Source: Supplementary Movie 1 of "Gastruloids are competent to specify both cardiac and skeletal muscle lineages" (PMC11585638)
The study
The authors aggregate mouse embryonic stem cells into gastruloids, keep them in culture for up to 11 days, and compare them with mouse embryos to study the cardiopharyngeal mesoderm, the embryonic tissue that in the embryo contributes to heart and head muscles.

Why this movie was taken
It is part of the basic description of gastruloids under the extended culture protocol. It shows one live gastruloid from the Zx1 mouse embryonic stem cell line at day 11. In this protocol the aggregates receive a Wnt activator (CHIR99021) for 24 h from day 2, then bFGF, VEGF and ascorbic acid from day 4 to day 7, with shaking from day 4, and then plain N2B27 medium. The image is a single greyscale panel that appears to be transmitted light, with no fluorescent marker mentioned. The anterior and posterior ends are not labelled. Scale bar 100 µm. No clock is printed, and the frame interval and playback speed are not stated. Many of the file's frames are repeats.

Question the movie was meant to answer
Does the gastruloid show any movement of its own at day 11, and if so, where and with what pattern over time?

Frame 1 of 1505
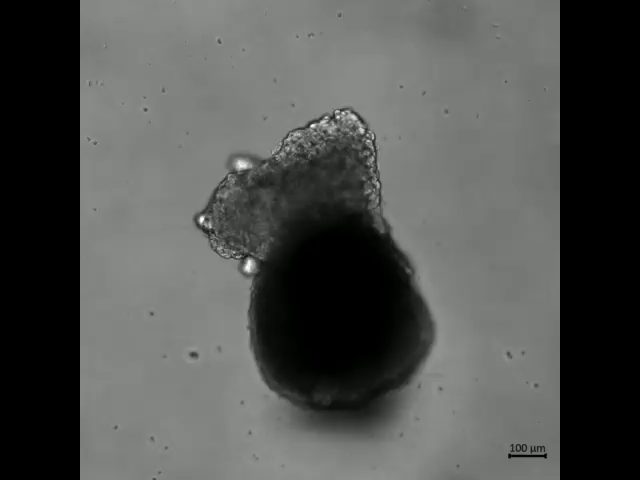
By day 11 this gastruloid has become a compact, multi-tissue body about 0.8 mm long, built from mouse embryonic stem cells that the Wnt pulse pushed toward mesoderm and axial patterning, and that bFGF, VEGF and ascorbic acid then supported toward cardiovascular fates. It has two visibly different regions: a thick, rounded mass roughly 0.5 mm across, packed with enough cells to block the transmitted light, and a thinner, two-cornered lobe whose rim resolves into individual rounded cells. A few bright, round bodies cling to the lobe, probably shed or dying cells or small vesicles. A smooth boundary layer around the dense mass suggests a cohesive, perhaps epithelial-like covering, but without a marker no tissue can be identified, nor can either end be called anterior.

In other gastruloid work, cardiomyocytes formed under similar cardiogenic factors contract spontaneously: membrane pacemaking triggers calcium release, calcium activates sarcomeres, and gap junctions spread the beat. Skeletal muscle could also twitch, usually less regularly. The movie asks whether any region here moves by itself, and whether it does so rhythmically; a local tug returning to the same position would separate contraction from drift. This single frame shows an intact, cohesive structure but cannot yet show whether it is contracting.

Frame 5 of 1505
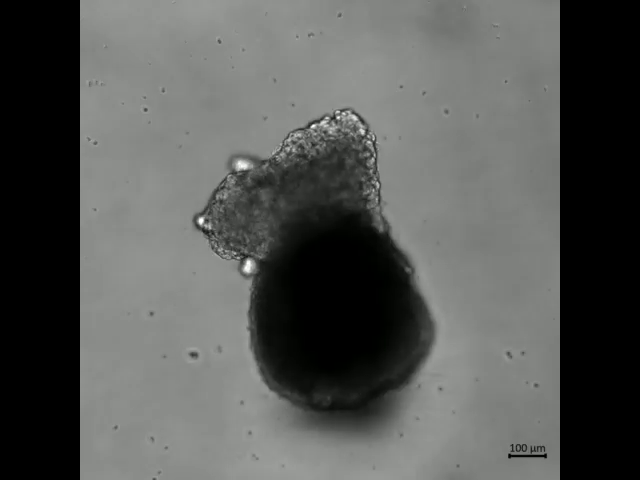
The gastruloid's lobe is already moving, though by only a few micrometres. Between the first image and frame 5, its pointed corner and its free upper rim settle about 2–3 µm toward the dense mass. The bright body at the junction shifts by about 2 µm, while debris in the medium stays put. The change is therefore a deformation of the lobe, not a shift of the whole body, and the outline of the dense mass is kept. The coarse image quality of the first frame limits how finely the change can be read.

A short settling movement like this would fit tissue recoiling from a contraction that began before the movie did, but one small step cannot show that. Slow passive sagging of the lobe is the alternative. The shape in these frames should not yet be taken as the resting shape: if muscle-type cells are active here, it may be any phase of a contraction and recoil, and a later pull and full return is needed to tell which.

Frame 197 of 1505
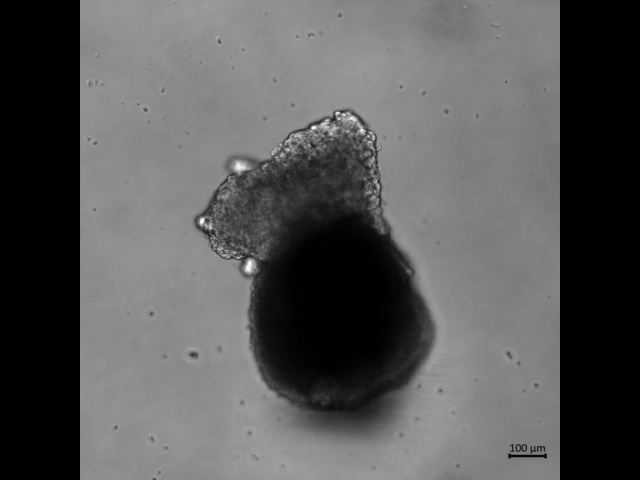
The gastruloid contracts repeatedly in this interval, at intervals of roughly 50–60 frames. Its thinner lobe deforms near frames 10, 52–61, 106–121 and 166–187, and returns each time to nearly the same shape. At 52 the pointed corner is drawn about 6 µm inward, the junction body rises toward the lobe, the body on the upper edge slides toward the corner and the far rim draws in. By 58 the corner and the upper-edge body have swung back the other way, while the far rim is still drawn in, and by 64 all have relaxed. Debris stays put and the dense mass barely shifts.

This quick pull and recoil is what muscle-type cells would produce by shortening together after a calcium rise and stretching coupled neighbours, which then spring back. The corner-first, rim-last order suggests that parts of the lobe shorten slightly out of step. The fairly even spacing favours cardiomyocytes, but four events and no frame interval cannot give a rate.

A thin, rounded outline on the upper part of the far rim is clear from about frame 16 and persists. It rides with the tissue, so it is probably a loosening cell or a long-lived bleb.

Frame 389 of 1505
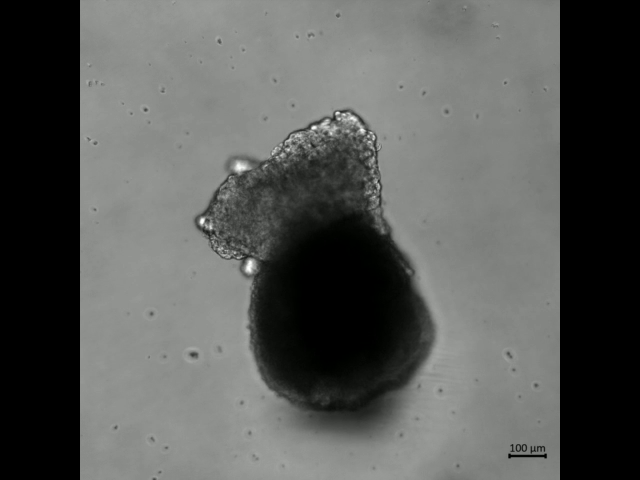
The gastruloid's lobe keeps contracting, but less evenly than before. A weak outward displacement of the corner, about 2–3 µm, appears for one image near frame 208. A full contraction follows at 262–283: the pointed corner, the bright body on it and the junction body are pulled inward by roughly 5 µm, then the upper-edge body swings away from the corner, and at 274 the far rim bulges about 3–4 µm outside its resting place before a second, smaller displacement ends the event. The lobe then rests for about 90 frames and moves again at 376, returning by 382. Debris does not follow.

The complete return each time fits short contractions with elastic recoil, probably by cardiomyocytes or skeletal-type muscle cells in the lobe or hidden in the dense mass. The long rest comes after a double event. A refractory or unexcited period, or an impulse that failed to spread, could cause such a pause, but a brief contraction between images could also have been missed.

The dense mass keeps its outline apart from shifts of a micrometre or two. The rounded outline on the far rim persists, making a rapidly retracting bleb unlikely.

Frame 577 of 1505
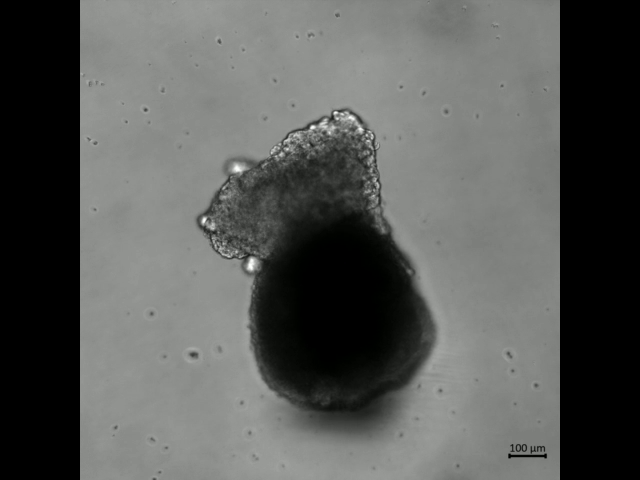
The gastruloid contracts three times here, with a long pause before the last. The lobe pulls at 424–433, about 50 frames after its previous contraction, and again at 478, 54 frames later. This second episode is prolonged: the lobe stays deformed in every image from 478 to 499, and its pointed corner swings back at 484 and is drawn inward again at 490–496, so it probably holds two or more closely spaced contractions. The tissue is relaxed by 505 and rests until about 571. At 577 the pointed corner and the junction body have moved inward by about 5–6 µm, the far rim has drawn in, and the body on the upper edge has slid about 7 µm toward the corner.

Opposite sides moving toward each other shows shortening of the lobe rather than drift, and debris stays put. Muscle-type cells, probably cardiomyocytes, could do this by shortening together after a calcium rise and dragging passive neighbours through cell junctions.

The pause after the multiple contraction resembles the one after the double event near 262–283. Extra, early beats followed by a pause are a known behaviour of pacemaking heart muscle, but here that is a guess.

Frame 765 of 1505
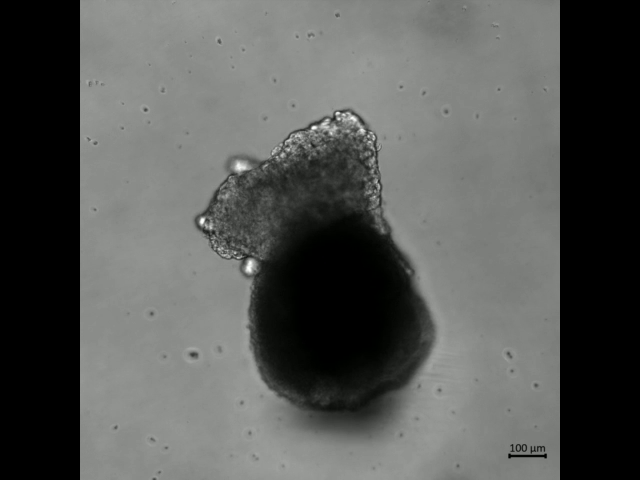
The gastruloid contracts four times across this interval and relaxes fully between. The pull seen at 577 reaches a second shape at 583, with the upper-edge body swung away from the corner and the far rim at its most inward, and is over by 589. An extra contraction follows early, at 601–610. The two inward positions near 577 and 607 are therefore separate events, since the lobe is at rest at 589 and 595. The tissue then rests for about 75 frames, contracts at 691–700, and contracts again at 745–760.

Each event lasts only two or three distinct images. The corner, junction body and rim return to within about a micrometre of their earlier places, which favours contractile cells pulling on elastic tissue over drift or slow remodelling. Probably, falling cytosolic calcium lets myosin release actin, and stretched neighbours restore the shape.

Before the 691 and 745 contractions the far rim creeps inward by about 1 µm over several images. This could be a slow rise in tension or early shortening of a few cells before the main group is recruited. The dense mass barely shifts, and cardiac identity is not established.

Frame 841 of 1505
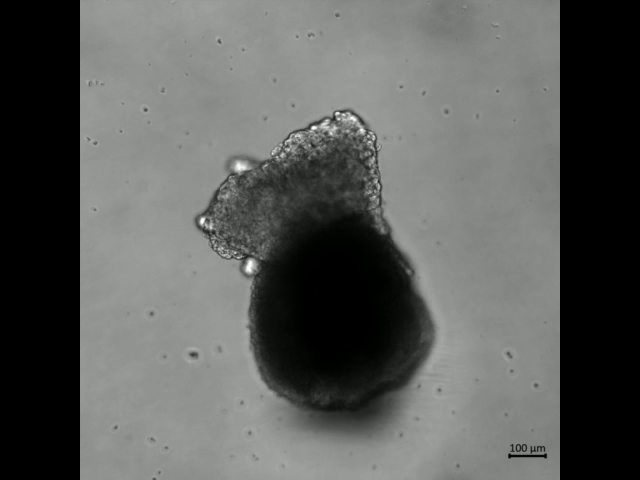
The gastruloid contracts once here, about 50–60 frames after its previous contraction. The lobe rests from 766, its far rim creeping inward by about 1 µm, and by 805 the pointed corner and junction body are pulled inward, the upper-edge body has moved about 7 µm toward the corner and the far rim has drawn in. By 811 the corner and upper-edge body have been carried outward, away from the dense mass, while the rim is still drawn in. By 817 everything has relaxed and stays so through 841.

The contraction thus has two phases: a pull across the lobe, then a displacement of its free edge away from the mass. Muscle-type cells activated at slightly different moments could do this, one region relaxing as another still shortens. A slow spread of excitation through gap junctions would give that delay, but no calcium signal was recorded to test it.

The fold in the thin flank of the dense mass looks less distinct at 841, but the whole field, including empty medium, brightens at that moment, so this is not tissue movement.

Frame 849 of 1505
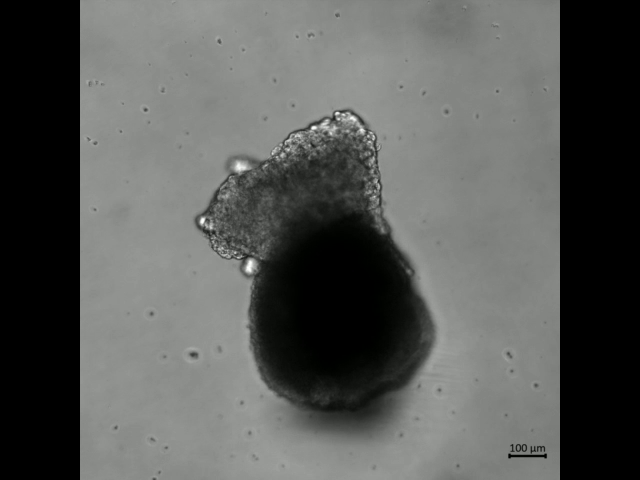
The gastruloid is at rest in this short interval. The lobe's pointed corner, its attached bodies, the far rim and the junction with the dense mass all hold their places to within a few tenths of a micrometre. The fold on the flank of the dense mass becomes a little clearer, but the medium around the tissue dims at the same time, so the change comes from illumination and not from a contraction or recoil of the flank.

The stillness fits the quiet phase of the cycle: the last contraction ended by 817, and earlier contractions were often about 54–60 frames apart. If cardiomyocytes drive the movement, cytosolic calcium should be low now and the sarcomeres relaxed, with elastic tissue holding the shape. The interval is far too short to say whether the rhythm is kept.

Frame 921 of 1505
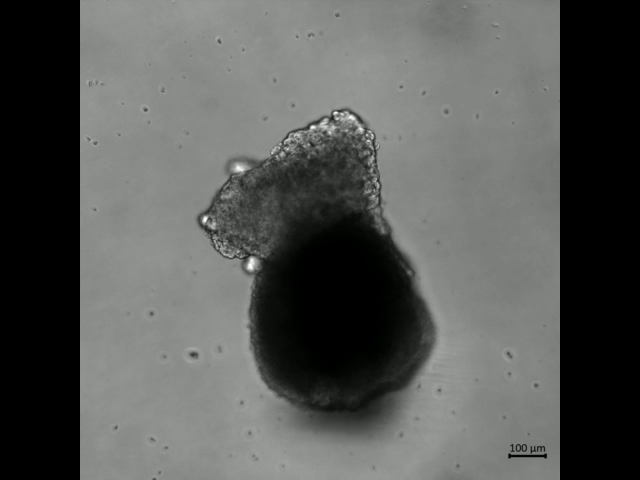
The gastruloid contracts twice in this interval, with a relaxed phase between. At 859 the bright body at the junction with the dense mass and the pointed corner are pulled about 6 µm inward, while the body on the upper edge shifts about 7 µm the opposite way, toward the corner. At 865 corner and upper-edge body are displaced outward instead, away from the mass, and at 871 the lobe is at rest. A smaller displacement follows at 877, when the far rim bulges about 4 µm outward for one image. The lobe then stays quiet until a slow inward creep at 907–913. At 919–921 the main pull returns: the corner moves about 8 µm and the junction body about 7 µm, while nearby debris stays put.

This similar deformation probably means that the same coupled group of muscle-type cells is activated each time. The whole contraction fits within about 12 frames.

Contractions now begin near 691, 745, 805, 859 and 919, spaced 54–60 frames apart. Such regular recurrence favours cardiomyocyte pacemaking, although the real time between images is unknown and skeletal-type muscle remains possible.

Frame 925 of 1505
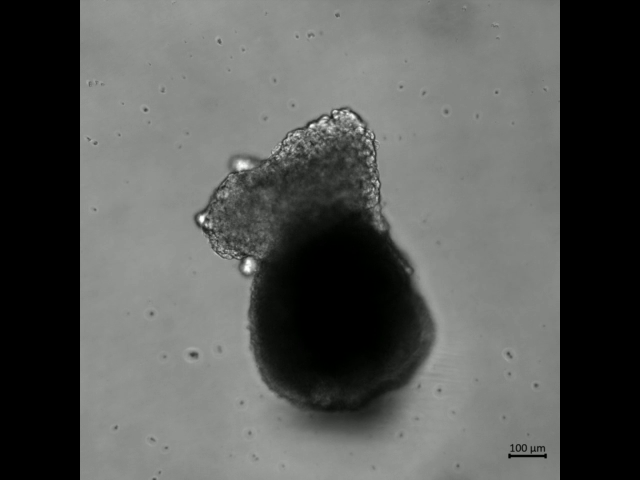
The gastruloid's lobe passes from the inward pull caught at 921 into the second phase of the same contraction. By 925 the pointed corner and the body at the junction with the dense mass have moved back outward, and the body on the upper edge has moved away from the corner, each by roughly 8–10 µm. The tissue has not simply relaxed, because corner and upper edge now lie some 4–6 µm beyond their resting places, away from the dense mass, and the far rim is still drawn inward. Nearby debris stays still, so stage motion cannot explain it.

The same order was seen at 859–865. Probably the muscle-type cells that pulled the corner in are relaxing while others still shorten and push or tilt the free edge away from the mass. Passive recoil alone should not overshoot much in tissue where viscosity damps inertia.

The coordinated movement of much of the lobe suggests mechanically coupled tissue, but does not show whether the active cells lie there or are hidden in the dense mass, whose outline shifts by only a micrometre or two. Without a frame interval, neither speed nor cardiac identity can be settled.

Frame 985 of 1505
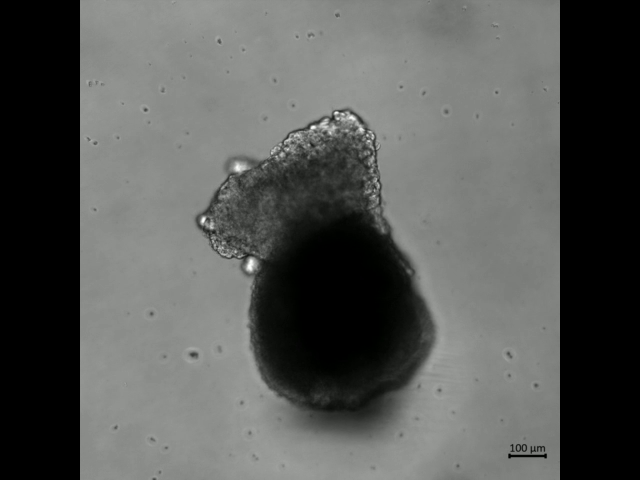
The gastruloid's lobe finishes the contraction seen at 921–925 and then rests. By 931 the corner and upper-edge body have sunk back toward the dense mass and the far rim has moved out again, so all markers are within a micrometre of the shape they had before the pull. They hold it through about 967. This confirms that the shape at 925 lay beyond rest and was part of the active event.

Over the last images before 985 the tissue barely creeps inward, by well under a micrometre. At 985 the next contraction is starting: the upper-edge body shifts toward the corner, the corner and junction body move inward, and the far rim draws in, each by about 2–4 µm. This is the first, inward phase of the usual pattern, caught early or only partly developed.

It begins 66 frames after the 919 contraction, slightly later than the 54–60 frames between the preceding ones. A modest variation of this kind is common in immature pacemaking heart tissue, but the coarse sampling accounts for at least several frames of it, and the cells are still unidentified.

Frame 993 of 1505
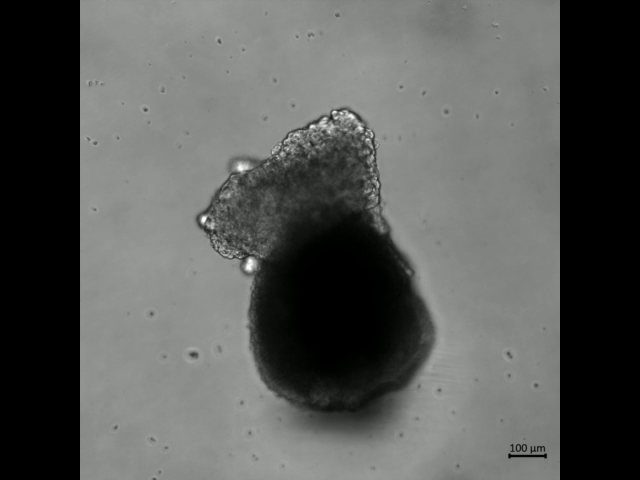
The gastruloid's contraction that began at 985 develops into its middle phase. By 991 the upper-edge body has swung away from the pointed corner by about 6–7 µm, and the far rim and the lobe's free tip have drawn inward by up to 6 µm from rest, the most in this event. The corner stays pulled in by 3–5 µm, while the junction body eases slightly outward. The shape is the same at 993. Debris stays put, so the tissue itself is deforming.

The broad part of the lobe therefore narrows from both ends at once, corner and far rim approaching each other. This shape lies between the inward pull seen at 859 and 919 and the outward displacement seen at 865 and 925. It is probably the same sequence caught at another moment, with muscle-type cells near the corner still short as those toward the free tip reach their peak. Because tissue barely compresses, the lobe should thicken as it narrows, and its altered shading would fit local thickening or tilting.

The dense mass keeps its outline, and the contracting cells remain unidentified.

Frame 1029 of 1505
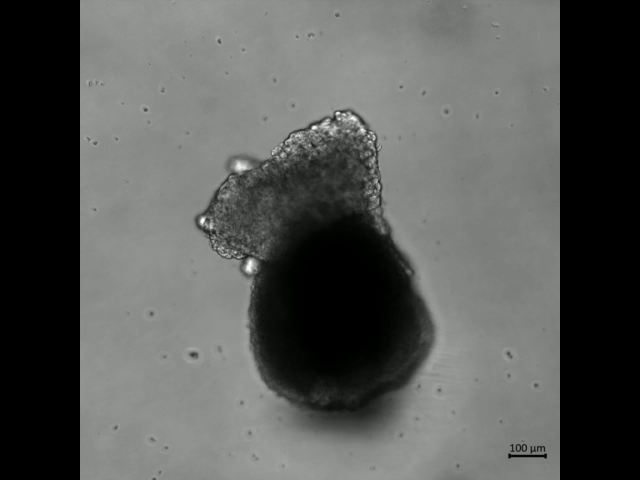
The gastruloid's lobe reverses most of the deformation seen at 990, then rests. By frame 999 the upper-edge body has moved back toward the pointed corner by several micrometres, and the opposite rim has returned outward. The pointed corner and the junction body also settle a few micrometres outward and toward the dense mass. Little changes from 999 through 1029, and debris stays put.

A quick change followed by a stable shape fits a twitch ending: as muscle-type cells relax, stretched neighbours and matrix probably restore the lobe. This supports reading 990–993 as a contracted state rather than lasting rearrangement, although which region shortened is still unclear. The lobe lengthens from corner to corner while its free upper rim sinks slightly toward the mass, as expected of tissue that conserves volume. The mass's thin flank may edge inward slightly, too little to call a beat. The still stretch suggests quiescence, but repeated or missed frames prevent any estimate of rhythm.

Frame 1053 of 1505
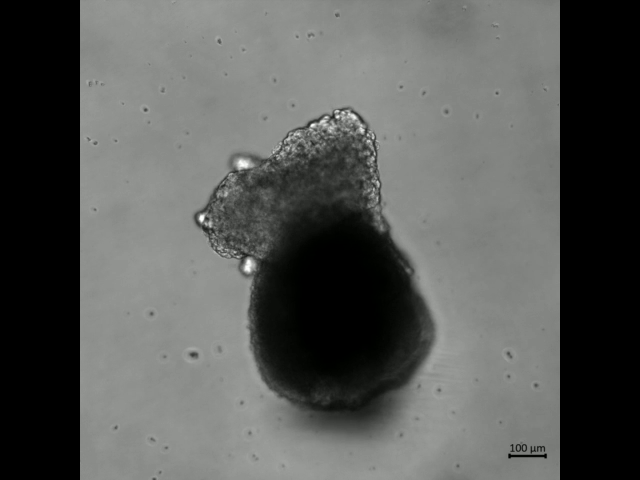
The gastruloid's lobe contracts again after its rest. A slow inward creep of 1–2 µm at 1033–1039 leads into a strong pull at 1045, when the pointed corner is drawn inward by about 8 µm, the junction body by about 7 µm, and the far rim draws in. By 1051–1053 the second phase has followed: the upper-edge body has moved roughly 9–12 µm from its position at 1045, away from the corner and the mass, and the corner and junction body have swung back outward. The far rim is still inward. Shading near the lobe's base shifts too, as expected if dark tissue is carried toward the lobe. Debris stays put, and the dense mass moves by no more than a micrometre or so.

The same two-step sequence seen at 859–865 and 919–925 thus recurs, which suggests one group of muscle-type cells activated in a fixed order.

The pulls near 919, 985 and 1045 lie 66 and 60 frames apart, continuing the 54–60-frame spacing of the preceding ones. That favours cardiomyocyte pacemaking, though the unknown frame interval leaves the true rate open.

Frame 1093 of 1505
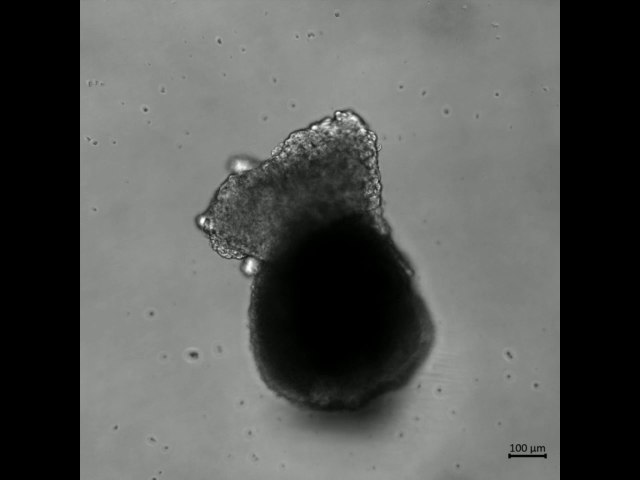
The gastruloid's lobe relaxes from the 1053 contraction by frame 1057, then stays quiet through 1093. The upper-edge body returns toward the pointed corner and sinks toward the dense mass by several micrometres, the far rim moves back out, and the corner and junction body settle at their resting places. Debris does not follow, so the tissue itself is recoiling.

The opaque area at the lobe's base also retreats, by about 3 µm, as the lobe relaxes. It moves by about as much as the tissue around it, so dark tissue being carried to and fro explains it as well as thickening and thinning would. The base is therefore only a possible site of contractile cells.

The contraction, from the pull at 1045 to this return, lasted about 12 frames, while the rest already lasts at least 36. Brief shortening with a longer quiet phase suits a twitch in which calcium rises and is cleared, whether cardiac or skeletal. If the recent spacing of 54–66 frames holds, the next pull would be due near 1100–1110.

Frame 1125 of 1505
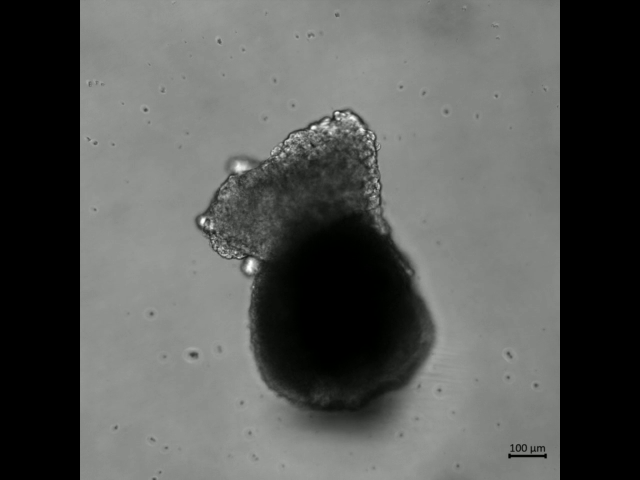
The gastruloid skips the contraction that the recent spacing predicted. With pulls recurring every 54–66 frames, the next was due at about 1100–1110, yet the lobe shows no pull at any moment up to 1125. The tissue is not perfectly still: from about 1111 the far rim and the upper-edge body creep inward by 1–2 µm and the pointed corner by less than 1 µm, with most of this by 1123. This slow creep resembles the one that came before several earlier pulls, but this time it does not build into one, and the opaque tissue at the lobe's base does not shift visibly.

A slow, weak shortening without a full twitch could mean that a few muscle-type cells are active while the main group is not recruited. Irregular pacemaking in immature cardiomyocytes, or impulses that fail to spread, are possible reasons, and sporadic activity of skeletal-type muscle is another. A twitch falling entirely between two images cannot be excluded, but the full contractions seen so far usually spanned at least two. The true length of the pause is unknown without a frame interval.

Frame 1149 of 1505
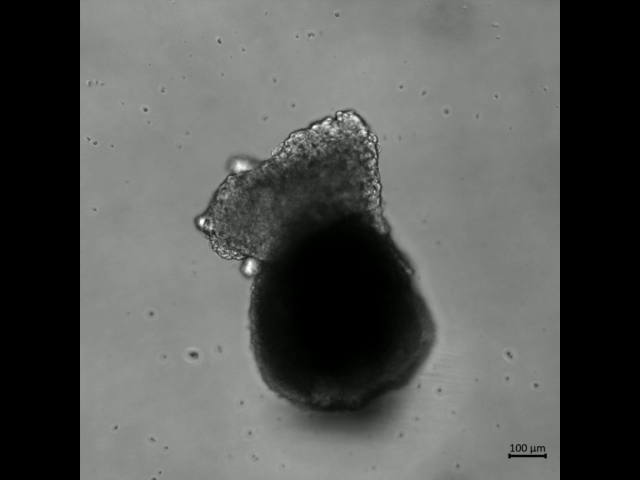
The gastruloid ends its long rest with a new lobe contraction. The far rim and upper-edge body remain slightly crept inward, by about a micrometre, through 1135. By 1141 the pointed corner is drawn inward by roughly 6 µm, the junction body rises toward the lobe by 4–5 µm and the far rim draws in by about 3–4 µm. By 1147–1149 they have swung back past rest: the far rim and the lobe's free tip bulge about 3–4 µm outward, and the corner and junction body sink a micrometre or two toward the dense mass. Nearby debris stays put.

The first step is the usual inward pull. The second is not the displacement seen at 925 and 1053, where the free edge moved away from the mass with the rim still drawn in; here the rim has been released and the lobe is briefly wider than at rest. Tissue damped by viscosity should not overshoot by recoil alone, so some other region, perhaps in the dense mass, may be pulling or pushing on it.

The pull comes 96 frames after the one at 1045, too long for one 54–66-frame cycle, so the activity is not strictly regular.

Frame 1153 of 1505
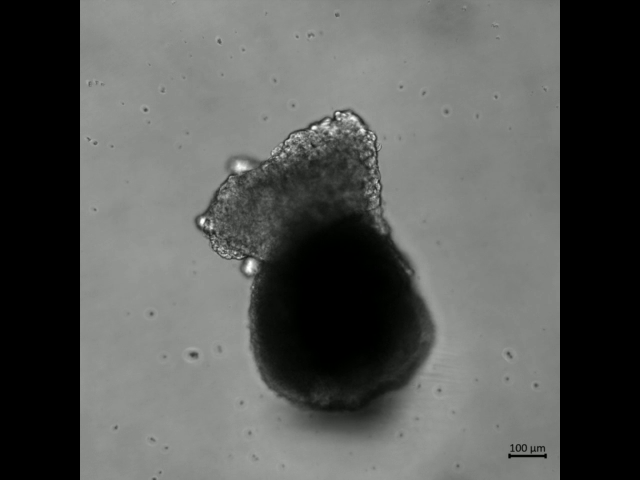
The gastruloid's lobe settles from the outward swing of 1149 to its resting shape. By 1153 the lobe's free tip has moved back inward by about 4 µm and the far rim has risen about 2–3 µm away from the dense mass. The pointed corner and junction body have shifted by 1–2 µm, and the upper-edge body has hardly changed. Debris stays put.

The bulge at 1149 was therefore a brief state at the end of the contraction and not a new resting position. It was gone by the next distinct image, so whatever held the lobe outward, whether another region still shortening or trapped fluid pressing on it, was released quickly. Probably calcium is now low throughout the muscle-type cells and the elastic neighbours and matrix set the shape. The whole event, from the inward pull at 1141 to this return, took about 12 frames, as in earlier contractions.

